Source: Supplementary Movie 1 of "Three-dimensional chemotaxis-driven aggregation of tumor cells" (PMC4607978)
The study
The authors embed human cancer cell lines in a three-dimensional basement membrane gel (Matrigel), film them over days, and measure cell and cluster number, size, velocity and proliferation. They compare the measurements with theoretical models and simulations.

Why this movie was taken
It is part of the basic description of PC3 cells, a human prostate carcinoma line with high metastatic potential, in the gel. The cells were first grown overnight in non-adherent U-bottom wells in medium with 1% methylcellulose, washed, and mixed into the gel, so the movie starts with a broad range of sizes, from single cells to multicellular clusters. No drug treatment is mentioned. It is a single-panel bright-field time-lapse in grey levels, with no fluorescent marker; objects at other depths in the gel appear out of focus. The clock at top left gives hours, from h00 to h80; with 21 frames, this is about 4 h per frame if evenly spaced. Scale bar 200 µm.

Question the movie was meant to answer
How do PC3 cells and preformed clusters of different sizes behave over about three days in a three-dimensional gel, in shape, size, position and relation to their neighbours?

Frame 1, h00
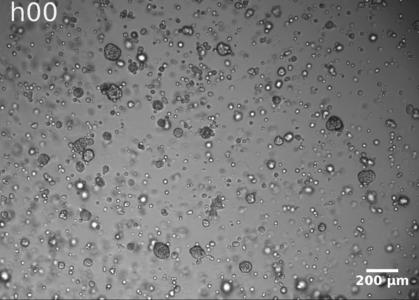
PC3 cells, a prostate carcinoma line isolated from a bone metastasis, are suspended here throughout a gel of laminin, collagen IV and other basement membrane components. Cells normally grip such matrix through integrins. PC3 cells hold one another largely through N-cadherin and cadherin-11 but lack α-catenin, the usual link from cadherin to actin, so their aggregates are looser than epithelial ones, and in Matrigel their clusters migrate better than their single cells (PMC3554680). The balance among cell contraction, adhesion, matrix remodelling and division should decide whether cells stay put, invade singly or gather. A cluster can therefore enlarge in two ways, by dividing or by taking in neighbours, and following individual objects over three days should help separate them.

At h00 the population is dispersed and has barely engaged the gel. Most cells are single or in twos and threes, round and about 15–25 µm across, with no clear protrusions, as expected of cells recently taken from non-adherent culture. The largest clusters, around 100 µm across, were built overnight in the wells. Some already have smooth, continuous outlines, suggesting that cohesion has rounded them up; others are lumpy, with individual cells still bulging out, so they are probably less compacted. Several objects lie close together, but neighbours blurred at other depths may not be touching. Viability and motility cannot be judged yet.

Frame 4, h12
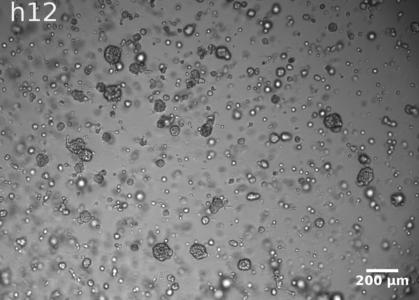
PC3 cells have begun to engage the gel and one another, and clusters are already growing by taking in neighbours. Beside the large cluster low in the field, a small neighbour lies apart at h00, touches by h04, is a bump on its flank by h08 and is largely within its outline by h12. This stepwise approach fits active movement followed by adhesion better than division, although division inside clusters cannot be seen here. The ragged aggregate near the centre also draws into a more compact body, probably as actomyosin tension shortens its cell contacts.

Fine projections now extend from several clusters and some small objects have elongated, suggesting adhesion to the matrix and traction on it. Large clusters barely travel, so the small partners seem to cover most of the distance. Merging is not instantaneous: the paired clusters left of centre press together but keep a visible boundary. Most of the population remains dispersed.

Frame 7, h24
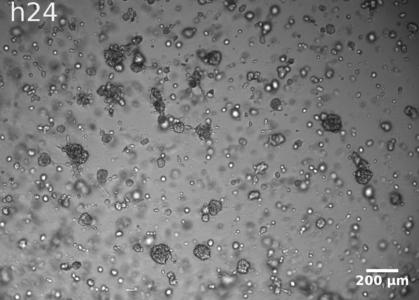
PC3 clusters are now becoming invasive at their edges while still joining neighbours, so spreading and gathering proceed together. The paired clusters left of centre keep their boundary through h20 but share nearly one outline by h24, so fusion takes many hours after contact, presumably while cells rearrange their junctions and contract. Two small clusters right of centre behave alike: already touching by h12, they keep separate rims through h16, press together by h20 and form one body by h24. At the right, the lower large cluster meets a small group that was still separate at h12; they touch by h20, and by h24 the group forms a short chain on its shoulder.

In the upper left, once-smooth clusters turn ragged as cells and spiky processes push out, probably through actin-driven protrusion and integrin grip. Nearby, a cluster stretches toward its neighbour, and elongated cells or processes help form a chain reaching toward the spiky central cluster. Such bridges could pull clusters together, but whether they follow chemical cues, matrix tension or chance contact is unresolved.

The large clusters low in the field stay round and nearly stationary, so invasiveness varies, perhaps with local matrix or neighbour density.

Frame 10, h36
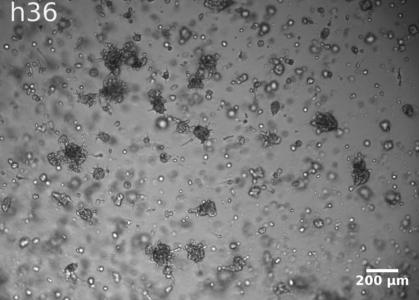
PC3 clusters are now linking into larger assemblies, and invasive edges have become the common state. In the upper left, the two neighbouring clusters join between h28 and h32. The ragged aggregate below them fills out into a radially spiky body that reaches the joined pair by h36, while a small spiky neighbour stretches to its side. A separate pair at upper centre also meets after its smoother member sprouts processes, so protrusion probably helps clusters find and pull on one another. At right, the lower large cluster draws in the chain on its shoulder and becomes one wedge-shaped mass by h36, so joining is not confined to the crowded side.

The large clusters low in the field, round at h24, roughen by h32 and bristle by h36; their apparent resistance to invasion was partly delay. The smaller one shifts toward the larger, the distance between centres falling from roughly 270 to 210 µm, and processes now reach into the narrowing gap, consistent with traction through cells or matrix.

Linking does not guarantee rapid fusion: the chain beside the central cluster persists, although that cluster compacts. Spindle-shaped single cells also appear, suggesting individual migration. Division may add to growth but cannot be resolved.

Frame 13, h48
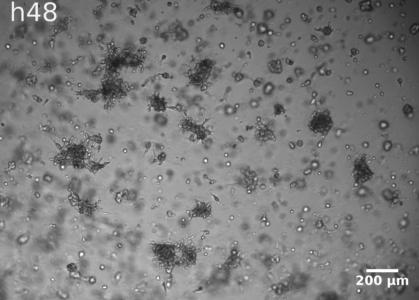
PC3 clusters are now converting bridges into mergers. In the low pair, strands of cells or processes span the gap by h40, and by h48 the core-to-core distance has shrunk from roughly 210 to 150 µm, with a lighter space still enclosed between the bodies. Both cores shift inward, the smaller one further, which favours mutual pulling, probably by actomyosin contraction through the bridge and possibly the stretched gel.

The large cluster at left takes in a small round neighbour, which reaches its flank by h44 and then becomes a spiky wedge pointing outward, so joining does not stop protrusion. A second neighbour is drawn to its upper flank by h48. Below it, two small clusters connect by h44 and then draw together.

The central chain that had persisted now shortens into one elongated body, and the upper-centre pair compacts into a single mass. The upper-left assembly remains lobed, so large groups remodel more slowly. Right of centre, two small clusters become joined through a single cell lying between them by h40 and form one spiky mass by h48, so small intermediates can serve as stepping stones. Many other cells stay round and isolated, especially toward the right edge, where neighbours are sparser.

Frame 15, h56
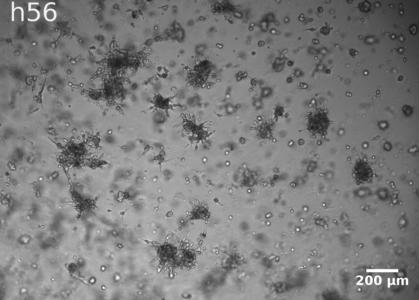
PC3 clusters are extending bridges to more distant neighbours while pulling earlier partners closer. Below the large cluster at left, the two connected small clusters compact into one body by h52, with long fine processes; by h56 a thin strand spans the gap to the large cluster. The cluster bodies have barely approached, so contact seems to precede hauling, and whether this strand is a cell or a process is unresolved.

In the low pair the lighter gap mostly fills, and the cores draw slightly closer yet remain distinct, as if cohesion outpaces internal mixing. The upper-left assembly also draws its side neighbour inward.

Bridges can probably fail: near the centre, a strand reaching between the star-shaped cluster and the elongated body at h52 is no longer evident at h56, though it may have left focus.

At right, the large clusters now bristle around compact cores, and the lowest rounds up from a triangular shape, so protrusion and compaction coexist even where neighbours are sparse.

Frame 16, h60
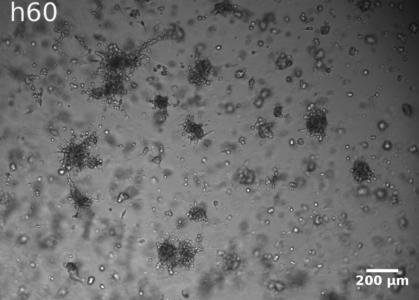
PC3 clusters are now beginning to haul along a bridge laid down earlier. The small cluster below the large left-hand one has moved about 40 µm nearer, its body tapering into a strand that now looks shorter and thicker, consistent with actomyosin contraction after contact. The small partner again covers most of the distance, perhaps because the larger cluster is more firmly anchored in the gel.

The upper-left assembly is now joined to a neighbour to its right by a continuous, beaded strand roughly 250 µm long, completing a broken line of elongated segments present at h56. Its length and texture suggest several cells in line rather than one process, but the neighbour has not yet clearly approached.

Elsewhere, protrusion begins to give way to compaction: the star-shaped cluster loses most of its long arms and rounds up, and the body formed from the central chain also shortens and carries fewer spikes. Fine detail elsewhere stays sharp, so lost focus is unlikely to explain this; overall brightness does drop between h56 and h60, however, so the recording was probably disturbed, and a change in culture conditions then cannot be excluded. The low pair stays about 140 µm apart between cores with a visible seam, so contact has not become rapid internal mixing.

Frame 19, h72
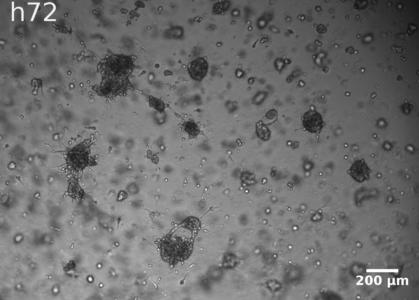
PC3 clusters are now pulling inward, and many have lost the bristling edges that looked like a lasting invasive state at h36. The upper-centre cluster, the large right-hand ones, smaller clusters right of centre and the one above the low pair all smooth out between h60 and h68. Such synchrony across the field points to a shared cue rather than only local tension. In other Matrigel cultures, the invasive switch of PC-3 and PC-3M spheroids is delayed or partly reversed by fresh medium (PMC2862707); whether medium was added here is unknown.

The low pair, still seamed at h60, merges into one body by h68, so fusion is slow to start and then quick. By then two strands link this body to the small cluster above, enclosing a clear space; they look thicker by h72, and that cluster has moved about 80 µm toward it. The small left-hand partner comes a similar distance nearer along a thickening, apparently multicellular bridge.

Bridges can also fail: the long beaded strand shortens to a stub on the upper-left assembly by h64, while its distant neighbour stays put, presumably because attachment there was weak. That assembly contracts, and a new strand now reaches from it to the formerly star-shaped central cluster. This cluster elongates and, since h68, is also linked by a thin strand to the body built from the central chain, which has rounded up.

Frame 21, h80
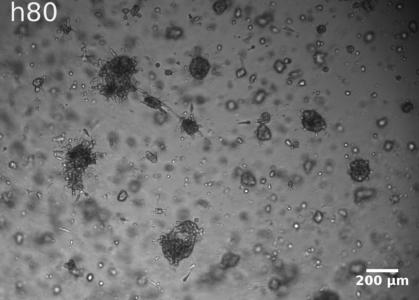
PC3 clusters are now completing mergers that began as bridges. In the lowest assembly, the two strands shorten and thicken while the enclosed space shrinks through h76, leaving only a small light patch within one ovoid body by h80. Cells probably contract along the strands and crowd into the gap. The left-hand partner loses its narrow waist and becomes the lower half of one elongated mass. Right of centre, a small round cluster travels about 40 µm along a thin link to touch its neighbour.

The formerly star-shaped central cluster is now held by straight strands on both sides and has become more spindle-shaped, as expected under opposing pulls. The pulls seem unequal: it moves about 35 µm toward the upper-left assembly, while the rounded body on its other side follows by only about half as much, so the strand between them lengthens rather than hauls.

Compaction is not universal: the left and upper-left assemblies still bristle, with spindle cells near the left one, while the isolated right-hand clusters stay compact and nearly stationary. Over 80 h, coalescence clearly builds the largest assemblies; many round single cells remain, and division's contribution stays unresolved.

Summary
PC3 cells adhere to matrix and to one another, and contraction through these contacts probably gathers them. At h00 they are round singles, small groups and preformed clusters. By h12 clusters already take in close neighbours. From h24 to h36 edges become spiky and clusters reach one another. By h48 bridges shorten: the low pair's cores, roughly 270 µm apart at h24 and 210 µm at h36, are about 150 µm apart, still seamed at h60 but one body by h68. Smaller partners usually travel further. From h60 to h80 some bridges thicken and haul clusters together while others fail; many clusters lose their bristles together and compact, although the left and upper-left assemblies remain spiky. By h80 a few large assemblies coexist with many unmerged single cells. Coalescence visibly builds the largest assemblies. Actomyosin contraction, integrins and cadherins are plausible drivers, but none is labelled; PC3 cells rely on N-cadherin for collective movement in Matrigel and lack α-catenin (PMC3554680), so their cadherin–actin coupling is unusual.

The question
The movie answers partly. Shape changes clearly from rounded (h00) to spiky (h36–h56), then often compact (h64–h80). Clusters enlarge by joining neighbours, shown early beside the large low cluster (h00–h12), at the right (h16–h36) and later by the low pair (h24, h48, h60, h68). The largest approaches run along visible contacts, smaller partners moving most, while many small round cells stay unmerged. Division inside clusters cannot be resolved here; in the companion film started from single PC3 cells, many isolated objects enlarge over days while their number hardly falls, so division probably contributes too. One field in one focal plane cannot give reliable counts, three-dimensional speeds or proliferation, nor show whether approach reflects chemical attraction, matrix pulling or chance encounter. Some apparent merging or loss may be movement through focus.

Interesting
First, bristling was often temporary and ended almost together, between h60 and h68, in clusters far apart. Brightness drops between h56 and h60, so the recording was probably disturbed just before. Fresh medium can partly reverse the invasive switch of PC-3 and PC-3M spheroids (PMC2862707), though no feeding is recorded here; a shift from matrix grip to cohesion or a softened gel are alternatives. The shape change is clear, the cause uncertain; log feeding, compare fresh with conditioned medium, and image actin, N-cadherin and laminin.

Second, bridges seem to carry tension: the spindle-shaped central cluster lies between straight strands at h80 and is drawn toward the upper-left assembly, while the long h60 strand was lost by h64. Anchorage may decide success. Moderately sure; cut strands by laser and measure recoil, and label nuclei to separate cells from processes.

Third, the large upper right-hand cluster drifts roughly 140 µm toward the crowded side between h00 and h80, without a visible bridge. Small round cells around it move the same way by only about 50 µm, and such cells across the field converge by a few per cent, as if the gel contracts and carries them. Gel strain could thus explain about a third of the drift, with migration or early absorption of neighbours adding the rest; stage drift or gel settling could mimic part. Low to moderate confidence; track embedded beads with and without myosin inhibition.

